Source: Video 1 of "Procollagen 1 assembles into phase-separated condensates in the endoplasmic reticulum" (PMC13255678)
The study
The authors use LX-2 cells, an immortalized human hepatic stellate cell line, to ask how procollagen I, a large secreted cargo, is organized inside the endoplasmic reticulum when collagen synthesis is high, and how it is prepared for export.

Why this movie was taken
It is part of the basic live description of intracellular procollagen I. The LX-2 line stably expresses the collagen chain Col1A1 tagged with mNeonGreen (Col1A1-mNG) from a doxycycline-inducible promoter; the caption does not say whether TGF-β was also added. The single gray channel is Col1A1-mNG fluorescence; no other organelle is labelled. One panel, one cell, time-lapse confocal imaging, one frame per second, with a printed clock (min:s) running from 00:00 to 01:04. Scale bar 5 µm. One cyan (called blue in the caption) and two red arrowheads were added by the authors to point to structures to follow.

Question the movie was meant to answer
How do the Col1A1-mNG-labelled structures behave over about a minute, in shape, number, position and contact with one another?

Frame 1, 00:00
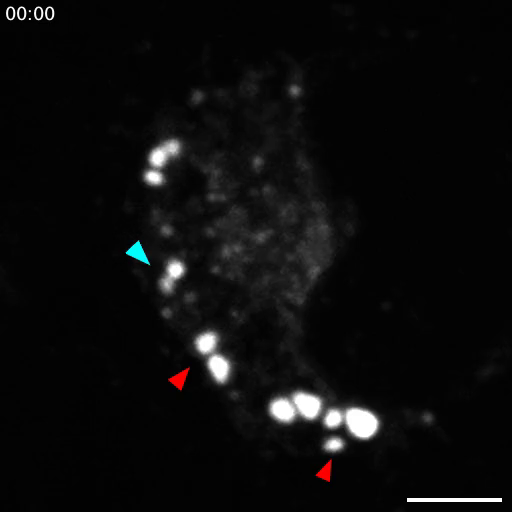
LX-2 hepatic stellate cells make type I procollagen, normally two α1 chains and one α2. The chains enter the ER lumen, are hydroxylated, and zip into a stiff triple helix about 300 nm long, which HSP47 stabilizes. From other work, export occurs at ER exit sites, where TANGO1 helps the COPII machinery handle this oversized cargo. Here the doxycycline-driven Col1A1-mNG reports where the tagged α1 chain is, but not whether it has folded or trimerized.

At the start, this cell holds its procollagen in two forms: a dim, mottled pool through the cell body, probably ER, and compact deposits far brighter than that pool, strung mostly along one side and into one end of the cell. The deposits range from faint puncta of roughly half a micron to rounded bodies of 1–2 µm; saturation may exaggerate the largest. Many sit in pairs or short chains, touching or nearly so, including those at the cyan and upper red arrowheads.

Rounded outlines would suit liquid-like condensates in the ER lumen, but also swollen ER cisternae, degradative compartments or large carriers, and without a membrane marker one frame cannot separate these. The next minute tests whether neighbours fuse, split, exchange partners or merely stay side by side.

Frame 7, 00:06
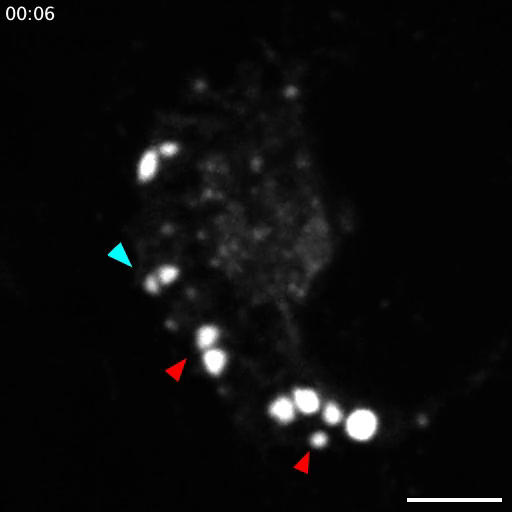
Procollagen deposits deform, shift and, in one case, apparently coalesce within seconds, so they are not rigid aggregates fixed in place. In the unmarked trio near the upper flank, the two lower bodies stay distinct through 00:05, then become one elongated body at 00:06, while the third remains beside it. That suggests fusion, though two bodies overlapping in depth would look the same; rounding up and staying single would support it.

Elsewhere, contact does not lead to merging. The cyan pair turns and moves outward by well under a micron with both partners intact, and the upper red pair stays apposed but separate. The lower red body slides almost a micron along its neighbours. The tapered member of the upper red pair and the largest deposit both become rounder, as surface tension in a fluid condensate would produce, but a flexible membrane compartment or tumbling could too. Separate ER membranes might keep touching neighbours apart; this label cannot show them.

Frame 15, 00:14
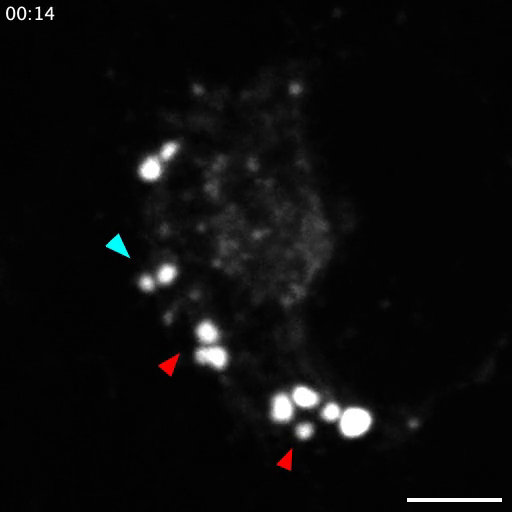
The procollagen deposits remain soft and mobile, and the lower member of the upper red pair now shows a possible division. It lengthens by 00:07, stays elongated to 00:12, swings across its partner at 00:13, and shows two unequal lobes at 00:14. A pinching fluid body or a dividing membrane compartment would look like this, but so would two bodies that had been overlapping in depth. The lobes are still joined, so separation is not established.

The presumed fusion product on the upper flank becomes compact by about 00:09 and stays single, which strengthens the case for coalescence within seconds. Its neighbour still has not merged. The largest deposit stretches around 00:09, then partly rounds up, so its shape change is reversible.

The cyan partners draw slightly apart, and the lower red body slides nearly another micron beneath its neighbours without joining them. Contact alone therefore does not ensure mixing; intervening membrane or a slow-merging surface could be the barrier.

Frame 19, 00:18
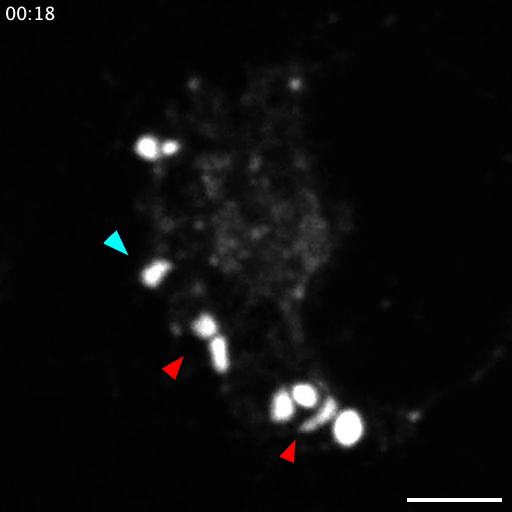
Two more sets of procollagen deposits now appear to coalesce, within a second or so of linking. The cyan partners, side by side since the start, are distinct at 00:14 and form one continuous rod at 00:15, in which the dimmer outer end has brightened to match the inner. The rod bends at 00:16 and shortens and thickens into a bean-shaped body by 00:18. Evened brightness and shortening suit fluid fusion, but two bodies turning until one lies partly over the other would look much the same, and the body is not yet round.

The lower red body stays clear of its neighbours through 00:16, links at 00:17 to the small deposit beside the largest one, and forms a thin crescent by 00:18. Surface tension alone would not produce a crescent, so crowding neighbours, an ER membrane or cytoskeletal pulling probably shapes it. Two bodies stretching into overlap remains possible.

The possible division at the upper red arrowhead is not supported: its two lobes become a single rod by 00:15, still apposed to its partner. The upper-flank fusion product stretches and recompacts without absorbing its neighbour, so some contacts still resist merging.

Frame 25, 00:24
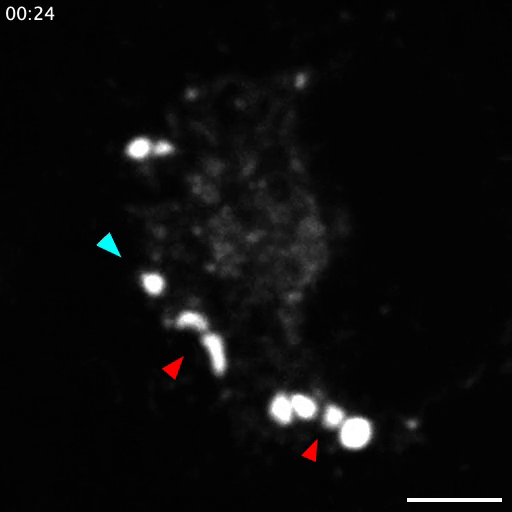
The upper red pair of procollagen deposits parts and meets again, so even an apposition that has lasted many seconds can be undone. The upper member rounds up and draws away from 00:19, leaving a clear gap by 00:20, with centres about 2 µm apart, that lasts to 00:22. By 00:23 it has elongated back toward its rod-like partner, and at 00:24 it arches while the rod bends, the two meeting end to end at a narrow junction. Something probably pulls or confines them, perhaps moving ER membrane or cytoskeleton, neither of which is labelled.

Both recent joinings now relax into compact single bodies, as soft, fluid-like material would. The cyan product loses its bean shape and is nearly round by 00:23–00:24, about 8 s after its partners joined, although a pair or rod turned end-on would also look round. At the lower red arrowhead the crescent draws in its tail by about 00:20 and is a small, rounded body by 00:24. Surface tension would do this, but so could a membrane compartment relaxing after fusion.

That body then tapers against the largest deposit at 00:23, yet both remain distinct at 00:24, so this contact has not become a merger. The upper-flank pair also stays unmerged.

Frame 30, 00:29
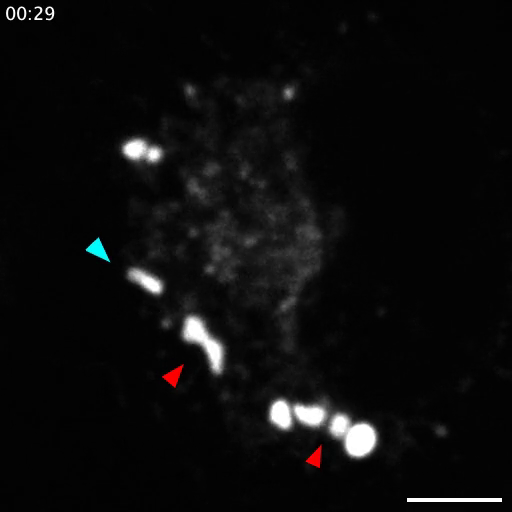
The upper red pair of procollagen deposits now appears to be joining, a few seconds after its partners came back into contact. The arched upper member compacts within a second, and the partners are still divided by a dimmer junction at 00:26. They meet more broadly at 00:27, and by 00:29 a bright, continuous neck links them. An opening fusion neck would look like this, but neither lobe has lost its identity, and blur or overlap could bridge a narrow gap. Widening and rounding would confirm it.

The cyan body no longer looks evenly mixed. A dimmer lobe appears beside the bright part at 00:25, shifts around it at 00:26, and lies at the outer end of a rod about 2 µm long by 00:29. Two partners that stayed distinct and swung around each other would do this, and their earlier roundness would then have been a pair seen nearly end-on. A single soft body stretched by moving ER, with one end leaving focus, is also possible.

Near the lower red arrowhead, one deposit flattens and draws slightly away from its outer neighbour, so contact is reversible. The marked body still touches the largest deposit without merging.

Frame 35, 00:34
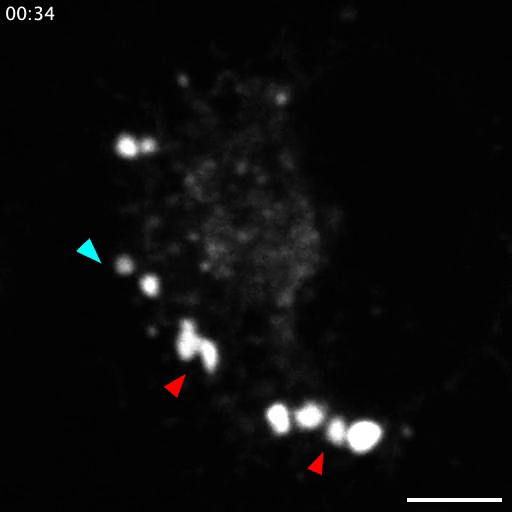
The cyan procollagen deposit comes apart into two bodies, so any joining in this pair is reversible. Its rod becomes two bodies between 00:29 and 00:30, a dimmer outer one and a brighter inner one, already about 1.7 µm apart centre to centre. They draw a little closer at 00:32, do not rejoin, and are clearly apart at 00:34. The same inequality, dim outer and bright inner, was present before they joined. Thorough mixing would have evened it out, so partners that overlapped in depth, or touched without blending, now look more likely than fusion followed by fission. The outer body's dimness could also include a shift out of focus. Surface tension alone would not pull them apart, so moving ER membrane or the cytoskeleton probably did.

The upper red pair has not completed its fusion: its neck narrows instead of widening, and its partners fold side by side, still distinct, with a weak bridge between them.

The lower red body spreads a faint skirt at 00:31 and recompacts without joining the largest deposit. The flattened deposit beside it rounds up, consistent with soft material relaxing.

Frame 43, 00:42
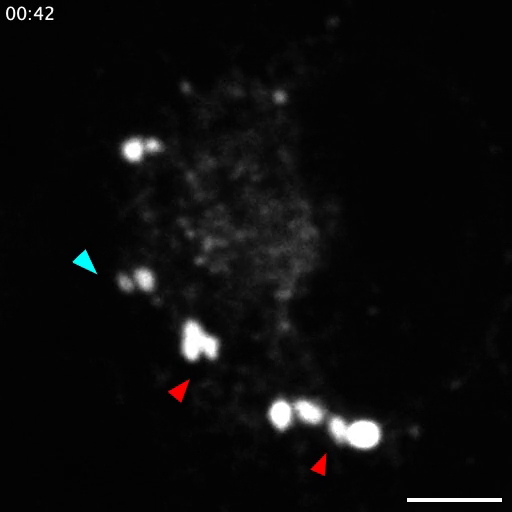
The procollagen deposits come back into contact without clearly mixing. The cyan partners stay apart through 00:39, then swing together by 00:41 and sit nearly touching but distinct at 00:42. Ten or so seconds as two bodies makes their separation secure, though not that they had ever truly merged. A faint procollagen punctum closes in on the inner partner by about a micron; with no sign of uptake, this could be transport or a shared moving ER.

The upper red pair is down to a thin bridge at 00:35, then meets broadly side by side at 00:37. From 00:38 the inner partner is shorter and the outer one broader, as if material were flowing through a neck into the larger body. Tilting in depth could look the same, and saturation hides any transfer. A persisting notch means fusion is incomplete, perhaps held up by membrane or viscous contents.

The lower red body presses more broadly against the largest deposit, still notched, and the upper-flank pair pivots unmerged.

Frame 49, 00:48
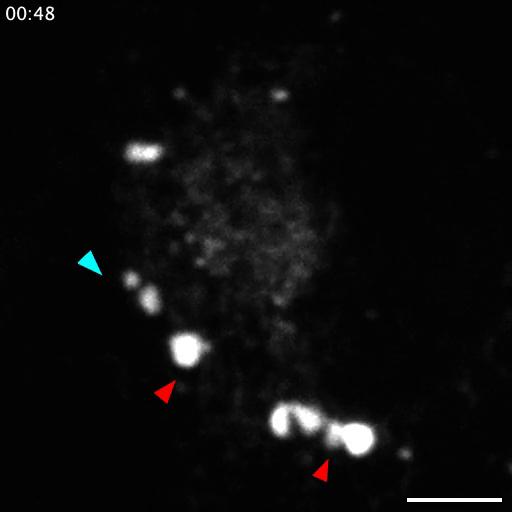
The upper red pair of procollagen deposits now appears to complete a slow fusion. Its notch fills between 00:43 and 00:45, the inner partner shrinks to a dim side bud, and by 00:48 one nearly round body about 1.7 µm wide remains with only a small nub. A smaller fluid body draining into a larger one through a widening neck would do this, and it strengthens the transfer I suggested earlier. The inner partner slipping behind the outer one is still possible, so the body needs to stay single.

The upper-flank pair, long unmerged, becomes a single rod nearly 2 µm long within a second, at 00:47. The formerly fainter end is now the brighter of the two, at 00:47 and 00:48. Mixing would even the ends out rather than reverse them, so a turn of the pair in depth is more likely than blending, and true joining is unproven.

In the lower chain, the two inner deposits join at one end into an arch, probably an early or membrane-constrained connection. The lower red body dims and broadens its contact with the largest deposit, most closely at 00:44–00:46, but remains distinguishable. The cyan partners pivot, still separate.

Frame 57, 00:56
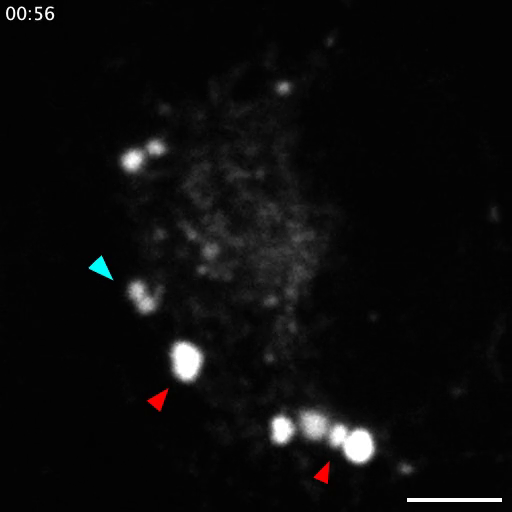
The procollagen deposits now follow two courses: one merger holds, while two other connections come undone. The upper red body takes in its last nub by about 00:51 and stays single to 00:56, alternating between rounder and oval shapes up to about 2 µm long. Several seconds without a partner reappearing strengthen the case for true fusion of soft material, with moving ER or cytoskeleton probably still deforming it.

The upper-flank rod becomes notched by 00:52, closes briefly at 00:53, and is two unequal bodies from 00:54. The smaller body is again the dimmer, at about three-quarters of its partner's peak, much as before they met, so their contents probably mixed little. The lower-chain arch breaks by 00:50, leaving one bright deposit and one dimmer, rounder one. Free mixing should have evened them out, and the dimmer one brightens again briefly at 00:55, so changing focus probably accounts for part of the difference. The lower red body stays distinct from the largest deposit.

The cyan partners make broad contact by 00:56, with a faint arm curving inward from the inner one, perhaps procollagen drawn along an ER tubule. Two lobes persist, so this is renewed contact, not established fusion.

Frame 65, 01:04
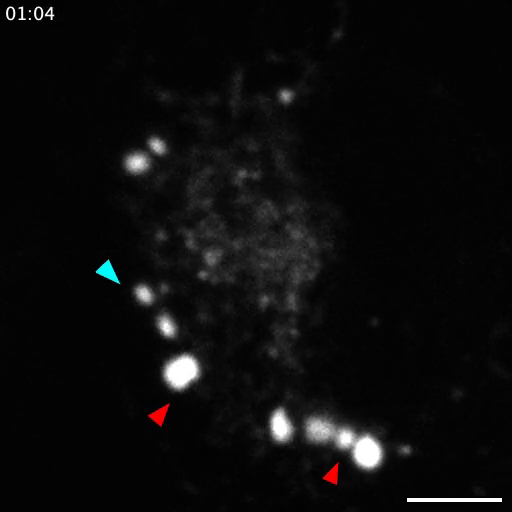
The procollagen deposits end the minute with some joined bodies holding and other contacts undone. The upper red body stays single, about 15 s after its partner shrank into it. It pushes out corners at 01:02, tapers at 01:03 and is compact again a second later, so it looks soft and recovers its shape, though tilting could contribute. The lower-arrowhead body and the larger upper-flank body, each formed by an earlier joining, also show no sign of splitting.

The cyan partners loosen from 00:57, are clearly parted by 00:59 and stand about 2 µm apart by 01:04, the inner one elongated along the line of separation. Their renewed contact was therefore reversible, and moving ER or cytoskeletal pulling probably parted them. The faint inward arm is reduced to a punctum, so a procollagen-filled ER tubule remains a guess.

The upper-flank pair stays separate and is dimmer, while the upper red body and the diffuse pool hold their brightness. Uniform bleaching would not do that; moving out of focus or losing procollagen could. The lower red body remains distinct from the largest deposit, after about 40 s of repeated contact. This mixture suits fluid-like procollagen held in flexible compartments whose membranes limit mixing, but showing that needs an ER marker. No export is evident.

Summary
LX-2 stellate cells load procollagen I chains into the ER, where they normally fold into stiff triple helices before export. Here Col1A1-mNG marks a dim, probably ER, pool and about twelve much brighter deposits along one flank and end of the cell.

The deposits change shape and partners within seconds. Two upper-flank bodies join at 00:06, and the lower red body joins a small neighbour at 00:17, rounding by 00:24. The upper red pair touches at first, parts at 00:19–00:22, meets again, bridges at 00:27, narrows, then becomes one body at 00:43–00:51. All three products remain single to 01:04, leaving about nine bodies.

The cyan pair looks joined at 00:15–00:29, but a dimmer lobe persists from 00:25 and the partners separate with the brightness they had before. They touch again and end about 2 µm apart. Other junctions form and break. This suits soft procollagen in flexible compartments, probably moved by ER or cytoskeleton. Neither folding nor export is visible.

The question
The movie partly answers the question. The deposits are mobile, deformable and often rounded. They can coalesce: compare the lower red body at 00:00 and 00:18, and the upper red pair at 00:00, 00:20, 00:29, 00:48 and 01:04. Number falls modestly through three apparent mergers. Position shifts by a micron or more, mostly with deposits staying near their neighbours.

Contact is often reversible: the cyan pair is a single rod at 00:29 and two bodies at 00:48 and 01:04, more likely the end of an overlap or unblended contact than fission of a mixed body. The upper-flank pair joins at 00:47 and parts at 00:54, also with its inequality intact. One plane and saturated signal leave true mixing unproven, and without a membrane label this movie cannot tell liquid condensates from fusing compartments. The authors' companion movies narrow this: similar deposits rarely overlap LysoTracker, which argues against acidic degradative compartments, and compact deposits spread out over minutes in thapsigargin. A bleached one regains only about a third of its signal in two and a half minutes, so its contents exchange slowly.

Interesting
1. Fusion time varies: some pairs join in one to three seconds, the upper red pair takes about twenty from first bridge to single body, and the largest deposit touches the lower red body for about 40 s without merging. Intervening membrane or differing viscosity could explain this. In another cell system, tagged COL1A1 puncta recover less after bleaching than the surrounding ER (PMC8486381). I am fairly sure of the variation, unsure of the cause. Fast volumetric imaging with an ER-membrane marker, plus FRAP of single deposits, would test it.

2. Deposits stretch into rods and a crescent, then compact. Outside pulling against surface tension or membrane elasticity is plausible, though tilting contributes. Confidence is moderate. Co-imaging microtubules and ER, then depolymerizing microtubules or actin, would test it.

3. Some deposits fade while others do not. The upper-flank pair loses over a third of its signal by the end, and one member of the lower-chain arch dims after 00:50, yet the upper red body and the dim pool hold steady. Bleaching of the whole cell would not be so selective. The arch member brightens briefly at 00:55 and 01:00, which suggests focus more than loss of procollagen. Confidence is low. Unsaturated z-stacks, and photoconverting one partner to follow transfer, would separate these.

